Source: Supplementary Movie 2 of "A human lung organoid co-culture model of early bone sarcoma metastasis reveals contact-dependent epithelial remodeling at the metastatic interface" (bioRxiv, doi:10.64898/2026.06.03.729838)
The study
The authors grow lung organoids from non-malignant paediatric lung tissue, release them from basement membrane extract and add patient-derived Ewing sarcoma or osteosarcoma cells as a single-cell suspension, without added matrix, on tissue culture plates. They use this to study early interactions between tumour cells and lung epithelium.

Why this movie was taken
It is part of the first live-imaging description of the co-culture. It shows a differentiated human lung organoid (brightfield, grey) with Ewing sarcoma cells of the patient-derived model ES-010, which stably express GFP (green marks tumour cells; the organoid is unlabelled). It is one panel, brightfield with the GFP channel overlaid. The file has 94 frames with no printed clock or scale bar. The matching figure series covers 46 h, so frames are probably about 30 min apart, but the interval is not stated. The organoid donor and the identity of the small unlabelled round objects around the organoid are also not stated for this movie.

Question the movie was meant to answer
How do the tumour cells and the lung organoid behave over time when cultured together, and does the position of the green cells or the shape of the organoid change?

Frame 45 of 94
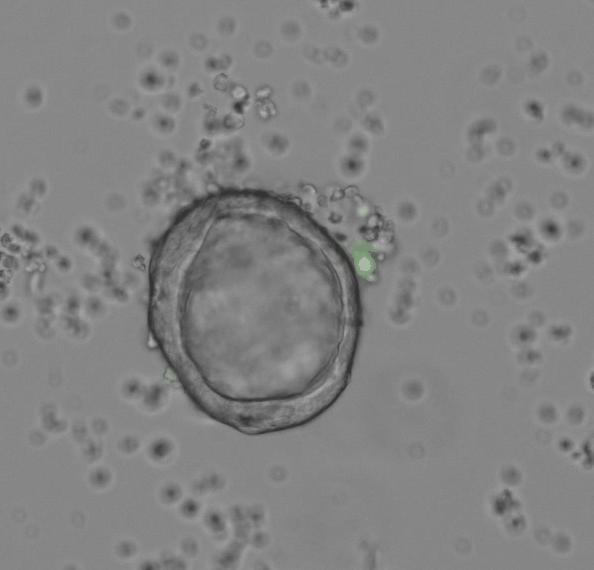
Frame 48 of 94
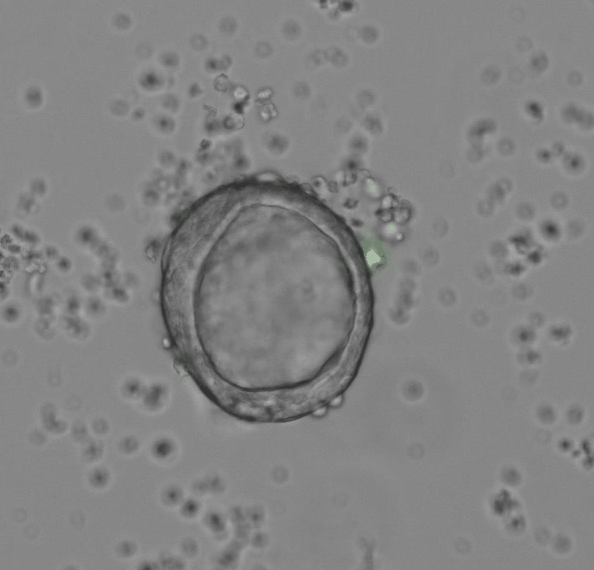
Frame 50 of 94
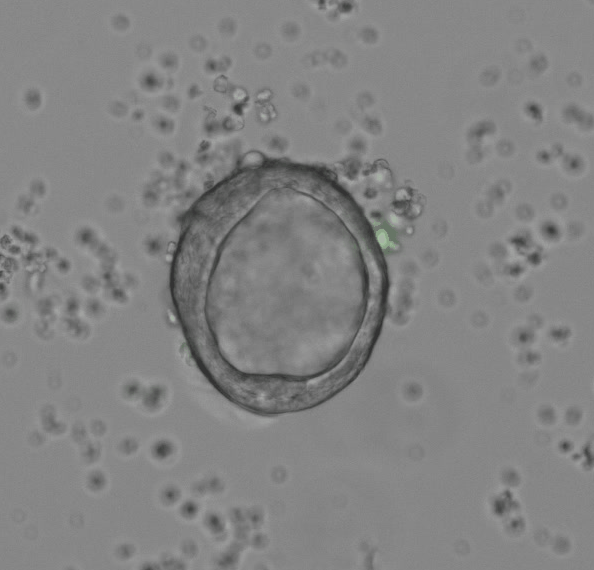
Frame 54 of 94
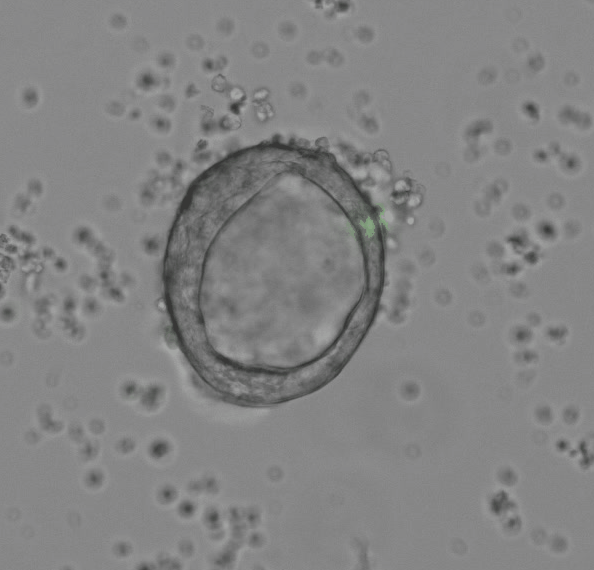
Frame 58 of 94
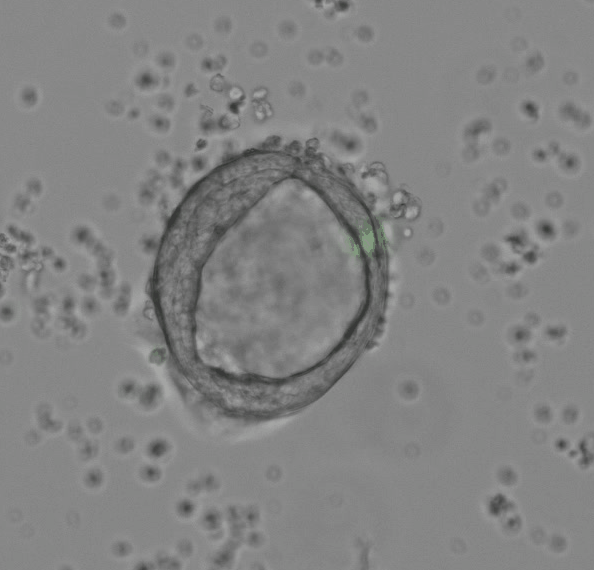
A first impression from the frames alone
The tumour cell holds its plate position across the wall while the wall passes it, so epithelium may cover the cell. Seen: read roughly from the contact sheets, the GFP core keeps nearly the same plate position along the direction crossing the wall from frame 45 to 83. Over the same period the outer epithelial edge beside it advances by a large part of the organoid's diameter. The core does move, but mainly along the wall, by several core widths between about frames 54 and 83. Inference: inward passage is mostly epithelial advance and the tangential part is mostly tissue rotation, so little inward crawling is needed. In this format, 'infiltration' could be epithelium engulfing or growing over a tumour cell held on the plate. A cell squeezing through the wall while keeping its plate position is not excluded.

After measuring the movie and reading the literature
Tumour cell moves inward, then tissue spreads past
In the one green sarcoma cell seen to cross an organoid wall, the cell was first carried outward with the organoid, then shifted back inward by more than its own width while the wall moved little, and only later did the spreading tissue move past it, so a near-constant start and end position does not mean the cell stayed still.

What this movie cannot show comes first: there is no z-stack, membrane label or bead control, and only one cell crosses the wall (1 of 2 green objects that touch it). Cause and depth are untested.

The first reader proposed that the green Ewing sarcoma cell kept its place on the plate while lung epithelium spread past it. I stabilised the movie on plate bodies (drift about 11 px over frames 45-83) and measured the cell and the wall contours along fixed and local wall normals.

The endpoints agree with the reader. Across the wall the cell nets only about 4 px outward over frames 45-61, while the inner contour advances about 50 px. The path does not agree. From frame 45 to 51 the cell rides outward 31 px with the tissue (tissue (28,-22), cell (27,-23) px). From 51 to 61 it shifts back inward 28 px (20 to 28 px with fixed normals), while the inner contour moves about 8 px. About three quarters of that contour's passage is therefore cell displacement. At the outer contour alone the share depends on the normal and is not firm. From 61 to 72 the reader is right: the cell moves 3 px and the wall gains 31 px on it. Motion along the wall is partly shared with tissue (correlation 0.76 in y, 0.38 in x), though the cell travels further.

So a stationary cell is not the account of entry, but active invasion is not proved either. The green blurs on crossing (sigma from about 10 to about 14 px). A slip under or over the flank, or release from a moving wall, would look the same here. The overlay hides green on dark wall lines, which splits one blurred source into three and exaggerates the dip.

The paper reads the event as active infiltration, citing GFP loss in Fig. 2b, a panel that appears thresholded. It reports spreading as well, but I found no separation of cell and wall motion in text, supplement or Figs 1-6. Fig. 4f, with another Ewing line, appears to show a cell within a wall, so true entry is plausible.

The nearest opened precedent is particle uptake by spreading aggregates, where particles above about 5 um are pushed away (PMC5691206). What remains is a caution from one cell: where it ends up inside the outline overstates how far it moved by itself.

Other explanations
A. Cell held on the plate, wall passes it. For: net cell motion +3.8 px over 45-61 and +3 px over 61-72. Against: +31 px then -28 px in between. As the whole account about 0.1; as the account of 61-72 about 0.8.
B. Cell slips under or over the flank in z, later covered by spreading tissue. For: blur on crossing, green overlapping intact wall lines for about 7 frames. Against: only indirectly, Fig. 4f appears to show an ES-080 cell in a wall. About 0.45. Not testable without z.
C. Hand-over between two green sources: faint green inside the wall at frames 50-51 while the outer cell is still bright. About 0.1.
D. Drift or display artefact: drift removed; masked and unmasked fits agree within about 4 px in nearly all frames. As sole cause about 0.05; the depth of the signal dip is display-affected.

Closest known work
Nearest opened: PMC5691206 (keyword passages), cell aggregates spreading on particle-coated substrates take up small particles at the edge; those above about 5 um are pushed away. Same: spreading tissue meets objects on a substrate. Differs: inert particles, no lumen, no tumour cell. It argues against simple covering of loose cell-sized objects. Left as new: only the cell/wall split of motion in one Ewing cell.
PMC4221723 (keyword passages): 3D time-lapse of GFP breast cancer cells with MDCK spheres; cancer cells surround and engulf epithelium. Differs: opposite direction, in gel.
PMC8019912 (keyword passages): Ewing cells in ex vivo mouse lung; no entry kinematics found.
PMC12442610 (search result only, not opened): active wetting of breast cancer spheroids.

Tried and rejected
Unstabilised centroid (drift misleads). Plain GFP centroid through the wall (dark lines mask green). A single fixed wall normal, later replaced by a local one: it changes the 45-83 net from -11 to +20 px and the outer-contour split, but not the 51-61 inward step. Registration of frame 1 to 45 failed, so no claim relies on it. Bystanders as bead substitutes (by eye, not counted): plate bodies shift when the margin arrives; several unlabelled bodies and the left green object end inside the projected lamella edge, none seen over the lumen. So ending inside the outline needs no invasion, which favours the first reader, but deep covering was not seen.

